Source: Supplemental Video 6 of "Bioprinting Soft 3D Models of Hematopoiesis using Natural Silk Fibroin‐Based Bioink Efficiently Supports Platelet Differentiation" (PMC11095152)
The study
The authors print human blood stem and progenitor cells in a soft gel of silk fibroin, gelatin and alginate, culture them with thrombopoietin so that they become megakaryocytes (the precursors of platelets), and image them in the gel.

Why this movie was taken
It belongs to the live volumetric imaging of megakaryocytes in the last phase of differentiation, filmed by confocal microscopy in a custom live-imaging chamber. Left: one segmented cell in grey on black; a narrow, darker strip at the far left edge is not explained. Right: a graph of volume (pixels) against time (timepoints), 0 to about 120, drawn as the movie plays. The related figure labels the surface marker CD61 in green; that this grey signal is also CD61 is likely but not stated. The cells are probably primary human cells from a healthy source. 121 frames; the frame interval is not given, and no scale bar is visible in the frames supplied.

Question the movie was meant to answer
How, if at all, do the shape and volume of a megakaryocyte in the silk gel change over time?

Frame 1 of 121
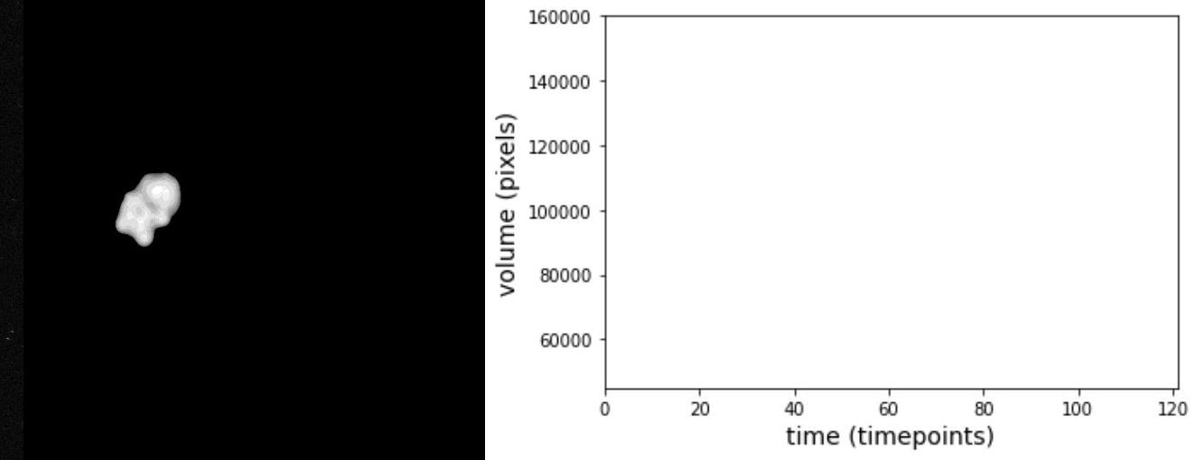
The system is a single human megakaryocyte, late in thrombopoietin-driven differentiation, held in a soft gel of silk fibroin, gelatin and alginate. In other work, such cells replicate their DNA without dividing, build an internal membrane reserve (the demarcation membranes) and pack the cytoplasm with granules. They then spend that reserve on proplatelets, long shafts pushed out by sliding microtubules, while actomyosin contractility restrains or reshapes the cortex. CD61, the integrin β3 chain that pairs with αIIb, marks the surface and internal membranes; the signal here is probably CD61, so the outline would report where labelled membrane lies. The experiment asks whether the cell's shape and segmented volume hold steady or change within the gel.

At the start the cell is already polarised and lobed rather than spherical: one large rounded lobe, the brightest part, joins a more irregular portion bearing several short, blunt protrusions. The large lobe may hold the nucleus and most of the cytoplasm, but no nuclear marker is shown. The protrusions are too stubby to call proplatelets; they could be blebs, actin-driven lobes or early extensions, and a single frame cannot separate these. Two cells in contact also remain possible. No volume has been plotted yet.

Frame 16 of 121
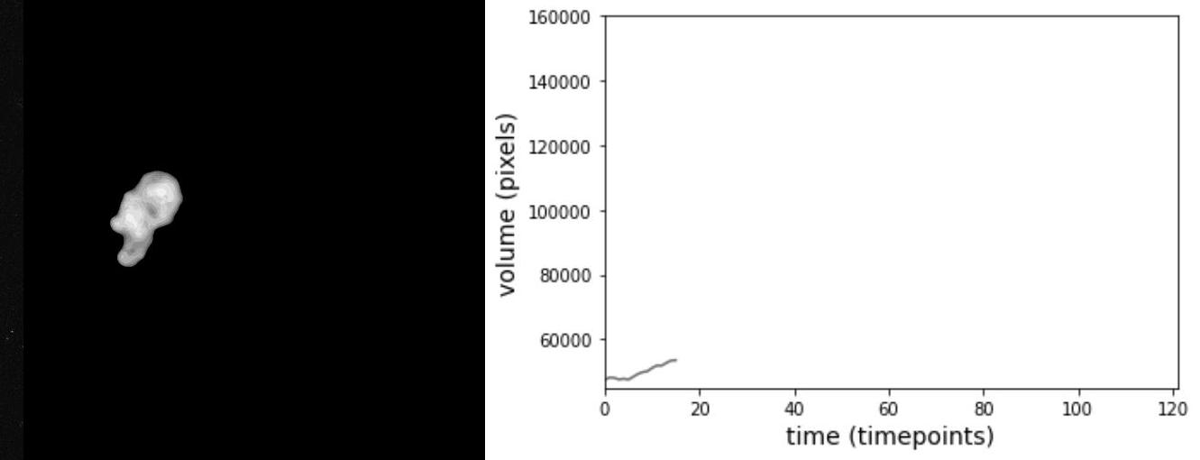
The megakaryocyte is now pushing out one of its blunt protrusions in a single direction, while the large lobe stays nearly in place. The stub opposite that lobe lengthens progressively into a thick, round-tipped finger, and the neighbouring knob stays short, so growth is local rather than a general spreading. Such sustained extension makes a brief, retracting bleb less likely. It could be an early proplatelet-type extension driven by sliding microtubules, or an actin-driven pseudopod working into the gel; its thickness and lack of beading do not settle which.

Segmented volume holds near 48,000 pixels for about five timepoints, then climbs to roughly 53,500, about 11% more, as the finger lengthens. Moving existing cytoplasm outward would not by itself add volume, so the cell may be taking up water, with reserve membrane probably supplying the new surface. Thin, dim regions entering the segmentation could also inflate the count. The finger is dimmer than the body, consistent with a thinner or less membrane-rich process.

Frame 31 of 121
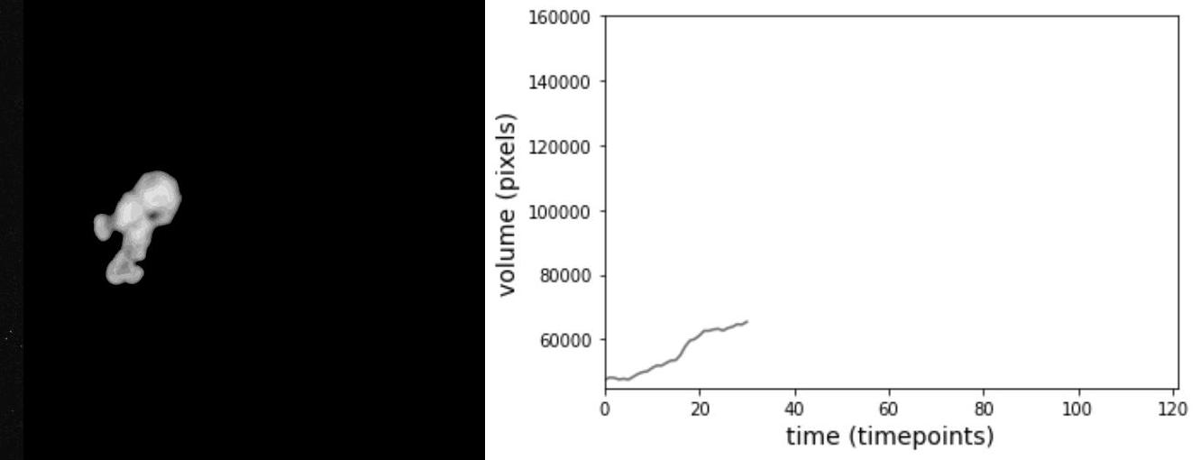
The megakaryocyte now switches from lengthening one process to reshaping its end and growing a second. The first finger elongates fastest up to about frame 19, then nearly stops as its tip broadens into a two-lobed foot behind a narrower shaft. The neighbouring knob, short until now, then extends into a rounded bud on a thin neck and keeps swelling.

A swollen end on a narrower neck looks more proplatelet-like than the earlier finger did. In other work, proplatelets branch through actin-dependent bending and bifurcation, but this tip could instead be spreading against the gel or through its pores. No long, beaded shafts or released fragments are visible.

Volume rises steeply to about 62,500 pixels during and just after the elongation, pauses, then reaches roughly 65,500, about 36% above the start. The large lobe does not visibly shrink, so the processes are not simply draining it; swelling with membrane recruitment remains plausible, as does dim material newly entering the segmentation.

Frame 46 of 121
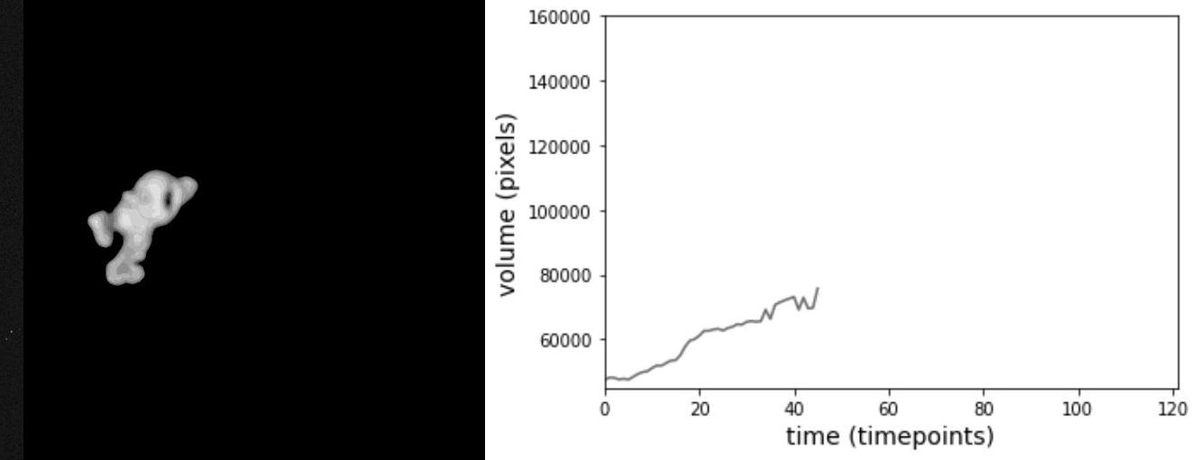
The megakaryocyte now extends from its opposite side too: the large lobe, smooth until now, raises a small bump by about frame 36, which by frame 41 has become a blunt, round-tipped process and then nearly stops. Meanwhile the second bud lengthens into a bent club, mostly before frame 39, and the first process keeps its two-lobed foot in place. Growth at opposite poles around a stationary body argues against a single migrating front. It fits multipolar, early proplatelet-type extension, but the processes remain thick and unbeaded. In mouse marrow, large protrusions without microtubule bundles extend as internal membrane fuses with the surface (PMC6211653), so sliding need not be the motor here.

Volume reaches about 73,000 pixels by timepoint 40, then jumps up and down by a few thousand before ending near 76,000. From frame 35 each sharp rise comes as the background strip brightens and each sharp fall as it darkens, so these steps reflect how the signal is detected rather than the cell filling and emptying. At the original background level, volume is about 70,000 pixels at frames 42–45, roughly 46% above the start. That slower rise accompanies new processes without visible shrinkage of the body.

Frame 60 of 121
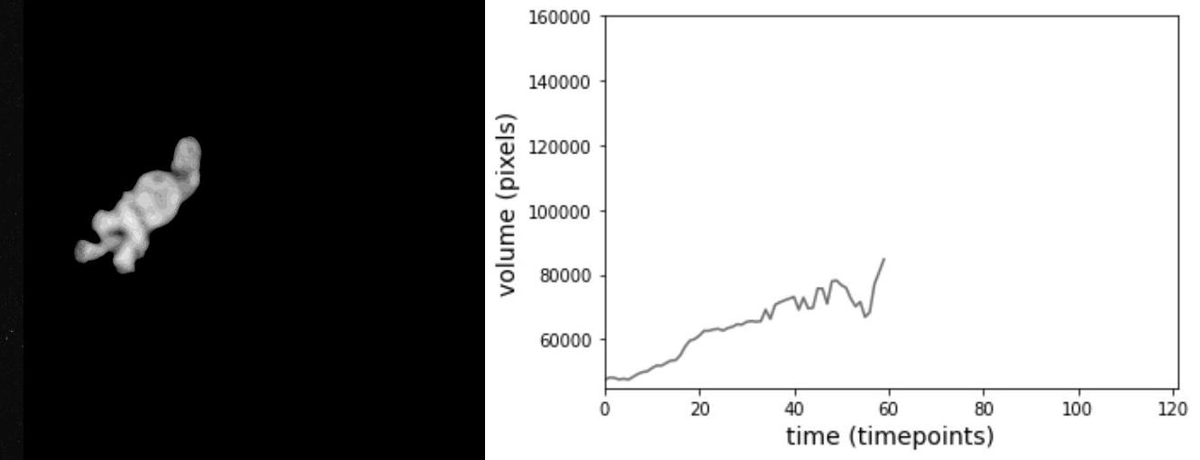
The megakaryocyte now retracts processes at one pole and then extends strongly from the other, so its outgrowths are reversible. The first process loses its two-lobed foot between frames 51 and 53: the foot rounds into a bright ball as its shaft dims, then only a short, bright stub remains. Cortical actomyosin probably pulls it in and concentrates labelled membrane. The second process is linked to the body by little more than a thread at frame 54, then carries a dim bead on a narrow neck at frame 55, the most proplatelet-like form so far. The bead is gone by frame 56; it could have been withdrawn, released or lost from the segmentation. A tiny round body just off this process at frame 50 alone is too brief to call a fragment.

After frame 55 the opposite process lengthens quickly into a bent, constricted shaft. The first stub re-extends with a hooked tip by frame 59, and by frame 60 a thinner, swollen-tipped process projects between the older stubs. Microtubule sliding or actin-driven protrusion could produce this.

Volume falls from about 78,000 to 67,500 pixels by frame 56, then climbs to about 85,000 with regrowth. Pulling cytoplasm back should conserve volume, so this coupling suggests that the measurement depends partly on how thin processes are segmented, though real fluid exchange remains possible.

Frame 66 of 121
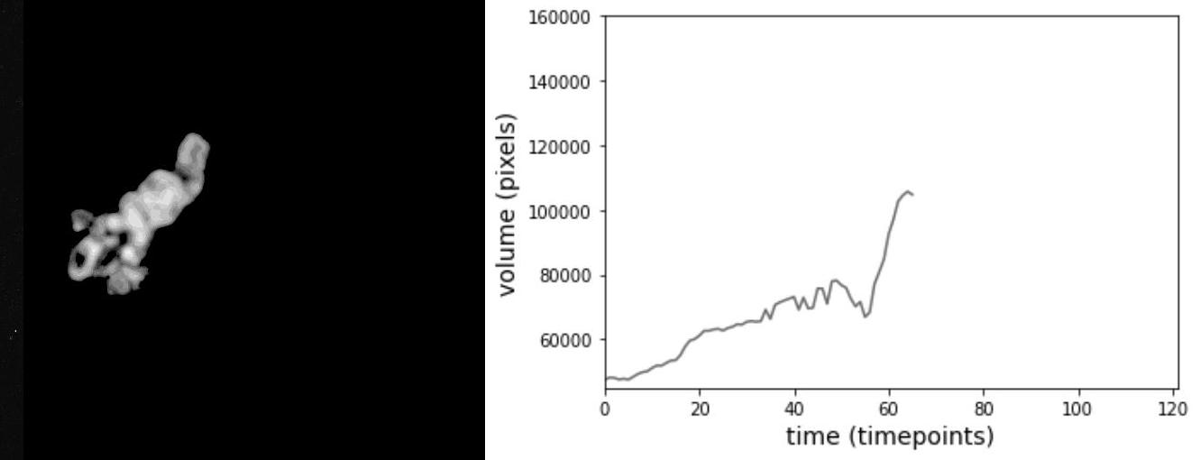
The megakaryocyte now elaborates the pole that had partly retracted, turning its two stubs and the thinner process between them into a branched set of narrow necks with swollen or ragged ends, while the opposite process holds its length. Most of this happens by frame 63. One branch spreads into a dim, frayed end whose slender side finger then shortens, another carries a knob on a thin neck, and the middle branch opens into a loop by frame 66.

These forms look more proplatelet-like than before. In other work, microtubules slide and loop back within proplatelet tips while actin drives branching. The loop could be such a bent shaft, but also a swollen tip outlined by membrane label around a dim interior. The ragged ends could equally be actin-rich protrusions probing the gel, or early fragmentation. The knob's link fades, but release is not shown.

Volume climbs from about 85,000 to 105,500 pixels, more than double the start, then levels off as branching slows. The background strip stays at the level it had at the start, so this rise is unlike the earlier one-frame jumps. The body does not visibly shrink, so reserve membrane probably supplies the surface, although dim, thin branches may inflate the count.

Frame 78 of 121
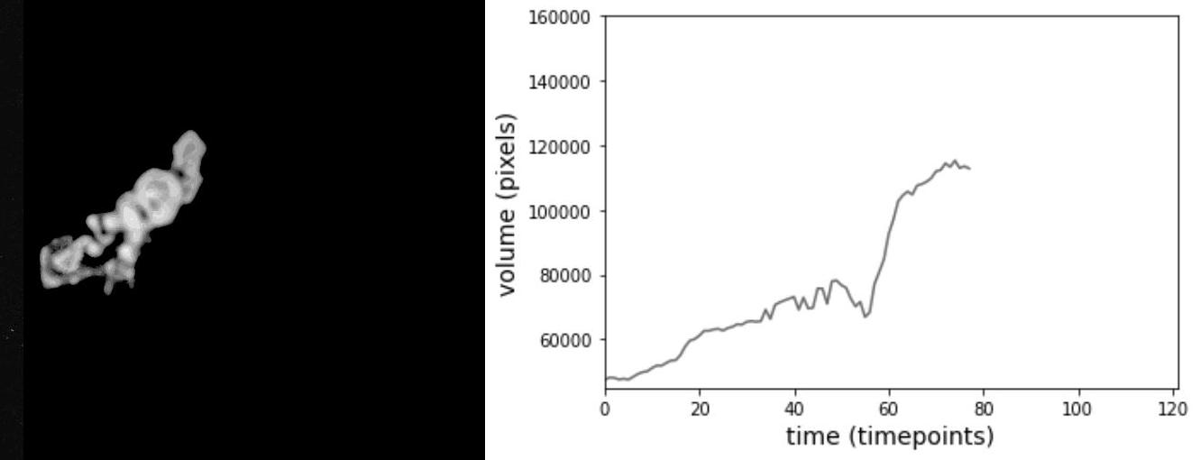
The megakaryocyte now carries one branched end further from its body while the shaft behind it narrows and bends, a more proplatelet-like arrangement. The loop has filled into a broad, swollen end by frame 68, which then moves steadily outward; by frame 78 it trails a tortuous, bead-like shaft and shows dim gaps within a brighter rim. The quick filling favours a swollen or folded tip over a simple bent shaft. Microtubule sliding could drive the extension, with actin shaping the tip, though neither is labelled.

A dim strand links this end to the neighbouring ragged branch, which narrows but keeps small side fingers. They may share cytoplasm, or merely overlap in projection. The small knob draws in and its branch becomes a hook, so retraction now looks likelier than release.

The large lobe rounds up without clearly shrinking, and the opposite process holds its length. Volume growth slows, reaching about 115,000 pixels near timepoint 74, then slips to 113,000, suggesting that the cell is now mostly rearranging existing processes.

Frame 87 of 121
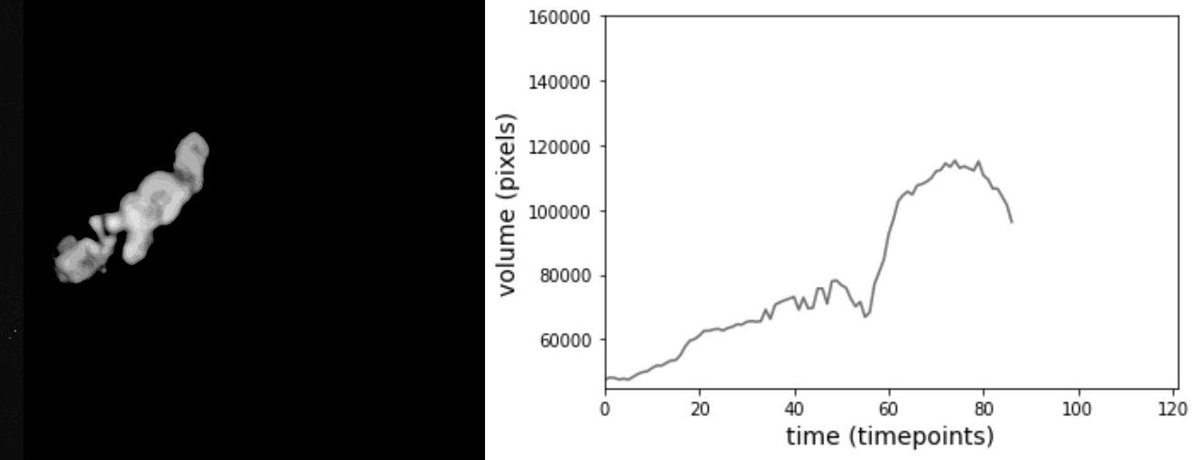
The megakaryocyte now appears to withdraw much of its branched pole, so net growth gives way to apparent retraction. The ragged branch loses its side fingers as the strand joining it to the far end thins and parts at about frame 81; the branch then becomes a smooth, blunt finger, while the strand's remnant folds into the far end. Cortical actomyosin probably pulls these protrusions in. The separation fits a breaking cytoplasmic bridge, but two overlapping processes drawing apart would look similar.

The far end meanwhile opens a thin-rimmed loop, which becomes ragged at frame 85. At frame 86 its outer part stands apart as a dim, frayed patch, and at frame 87 that patch is gone, leaving a compact mass. A looped shaft or a thin membrane sheet could be withdrawing, but the patch fades and vanishes in place without moving inward, so loss from the segmentation is more likely for this last step. The mass still appears tethered by a bent, narrow shaft, so platelet release is not shown.

Volume briefly regains 115,000 pixels, then falls to about 96,500, fastest at the end. The opposite process persists and the body keeps its bulk, again tying measured volume to the thin branches; fluid loss remains possible.

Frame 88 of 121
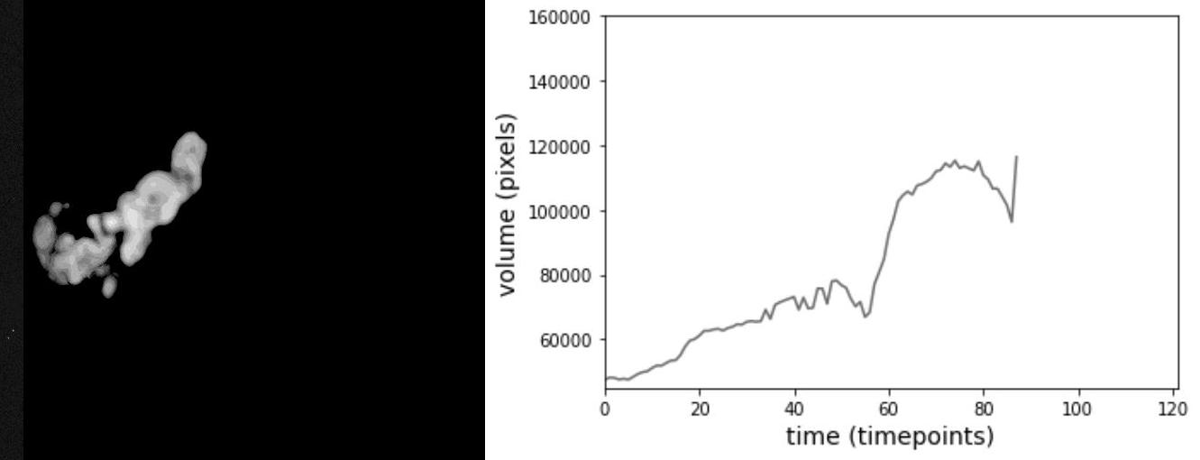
The megakaryocyte's far branched end now appears as a cluster of rounded bodies: a large oval beside it with a smaller, bead-tipped knob beyond, and another oval on the opposite side, apparently separated from the mass by a dark gap. These resemble swollen proplatelet ends or platelet-like fragments, but thin, unlabelled or dim necks could still connect them, so release is not established. Fragments or debris from outside the cell are also possible.

They all appear within one timepoint, while the body and opposite process keep their form, and measured volume leaps from about 96,500 to 116,500 pixels. The cell is unlikely to make that much material in one step. The large oval covers the place of the frayed patch seen at frame 86, so at least this part was probably there throughout. The background strip also brightens, as it did repeatedly at frames 35–49, but those changes moved the count by only about 3,000–5,000 pixels. Most of the leap therefore probably comes from whole pieces being counted again once a dim link joins them to the cell. The retraction and volume loss I described up to frame 87 may partly reflect such branches dropping out of the segmentation.

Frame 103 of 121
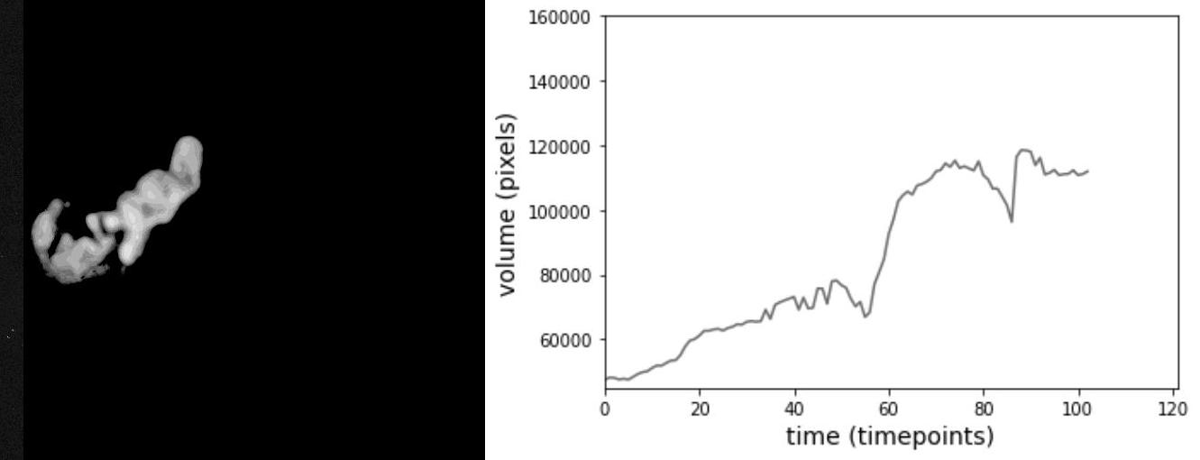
The megakaryocyte has largely stopped extending and now holds a stable, branched form. The large oval at its far end, which I listed as a possible loose fragment, is joined to the main mass through a tapering neck that is clear from frame 89. The oval and its smaller terminal knob then persist through frame 103. This bead-on-a-neck chain supports a swollen, proplatelet-like end still attached to the cell, with microtubules probably supporting the bent shaft.

The other, isolated oval comes and goes. It is present through frame 91 and at frames 93, 96 and 100, but absent in between and afterwards, each time returning nearly the same size and in nearly the same place, beside a small speck near the blunt finger's tip. Departure or withdrawal would not undo itself like this, so the segmentation is probably including or dropping a lasting object. Its bright core suggests that inclusion turns on a faint link rather than on the oval's own signal. Whether it is a tethered bead or an already released fragment stays open.

Volume peaks near 118,500 pixels, falls to about 111,000 by frame 94, then stays nearly flat; the oval's returns account for only a small part. The body and opposite process change little, so this plateau, more than twice the starting volume, suggests that net expansion has paused.

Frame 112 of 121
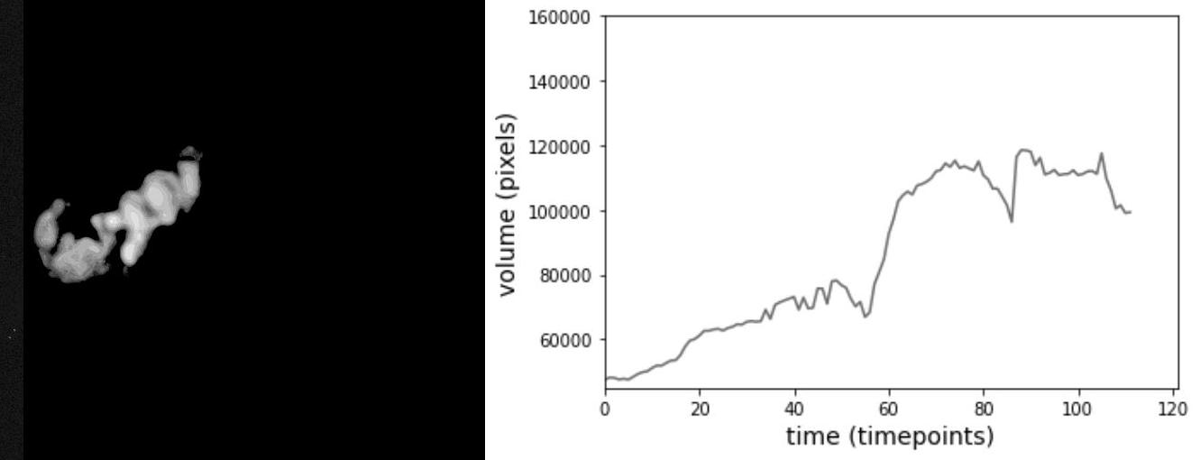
The megakaryocyte now appears to withdraw the process opposite its branched end, the first clear shortening at this pole. The process nearly holds its length through frame 107, becomes a rounded knob by frame 109, then reappears at frame 112 as a narrower shaft with a dim, frayed cap. Cortical actomyosin could pull it in while the adjoining body becomes rounder and brighter, and actin or microtubules could then drive regrowth. However, the cap suddenly occupies about half of the lost length, beyond a dark gap, so a dim end may have persisted outside the segmentation. The branched pole barely changes, so any contraction is local.

Volume falls from about 110,000 to 99,000 pixels, mostly by frame 109. Retraction alone should conserve volume, and the background strip does not change, so loss of dim material from the segmentation or real fluid loss must contribute.

The isolated oval near the blunt finger returns once more, at frame 106 only, with a spike to 117,500 pixels that is larger than the oval's earlier returns produced. This again fits a lasting object that is intermittently included; whether it is a released fragment remains open.

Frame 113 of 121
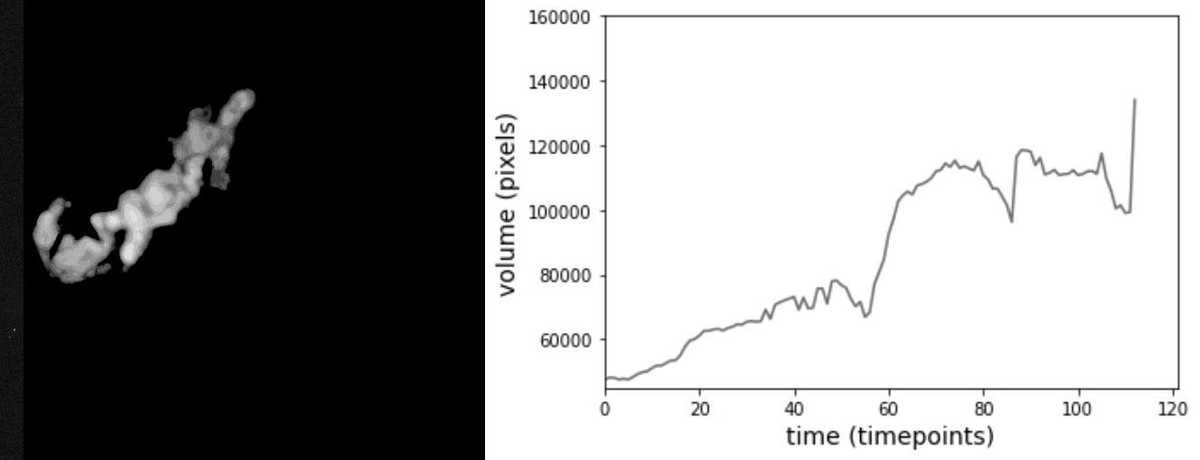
The megakaryocyte now appears with a large branched extension at the pole I described as withdrawing: a narrow, knobbed shaft leads into a broad, dim, ragged expansion with a long round-tipped finger and a blunt side branch. This resembles a proplatelet-like arbor, with thick swellings joined by thinner regions, and it would make the cell strongly bipolar around its central body.

The arbor probably did not grow in this interval. It appears complete in one timepoint, while the body and the other branched pole barely change, and volume leaps from about 99,500 to 134,500 pixels. The segmentation has more likely joined material it previously excluded, and the frayed cap at frame 112 lay where the arbor's base now sits. The retraction I inferred up to frame 112 may therefore have been largely dropout.

The arbor could also belong to a neighbouring megakaryocyte or a fragment touching this one. Very rapid extension cannot be excluded without the frame interval, but it would require an abrupt volume gain with no visible source.

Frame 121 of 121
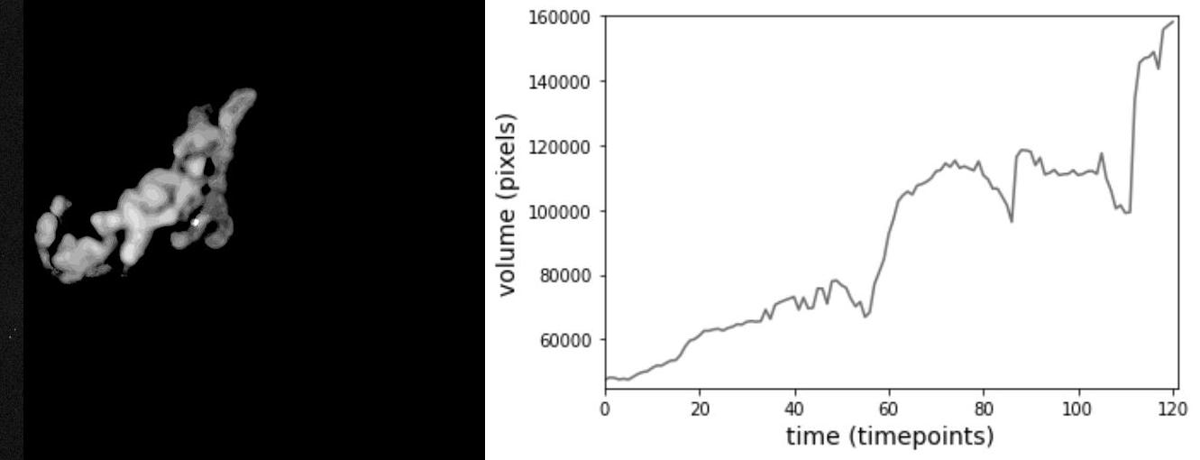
The megakaryocyte ends as a strongly bipolar, branched form, with its newly included arbor forming a dim network beside the body. A hooked, forked piece appears at frame 114 beyond the arbor's side branch; the gap narrows, and by frame 119 a continuous strand joins them. A process could have bridged the gap, but the piece's sudden appearance makes recovery of a dim link more likely, and a neighbouring cell remains possible. A Y-shaped branch on a thin neck also appears at frame 114 and is gone at frame 118, through dropout, withdrawal or detachment. The compact bright spot from frame 120 could be a label aggregate, debris or a fragment.

At the opposite pole, constrictions sharpen around the oval and its knob, giving a more beaded, proplatelet-like chain, without demonstrated platelet release.

Volume reaches about 158,000 pixels, 3.3 times the start, largely in steps as dim pieces join. Remodelling is clear and early gradual expansion plausible, but the final figure probably overstates true growth.

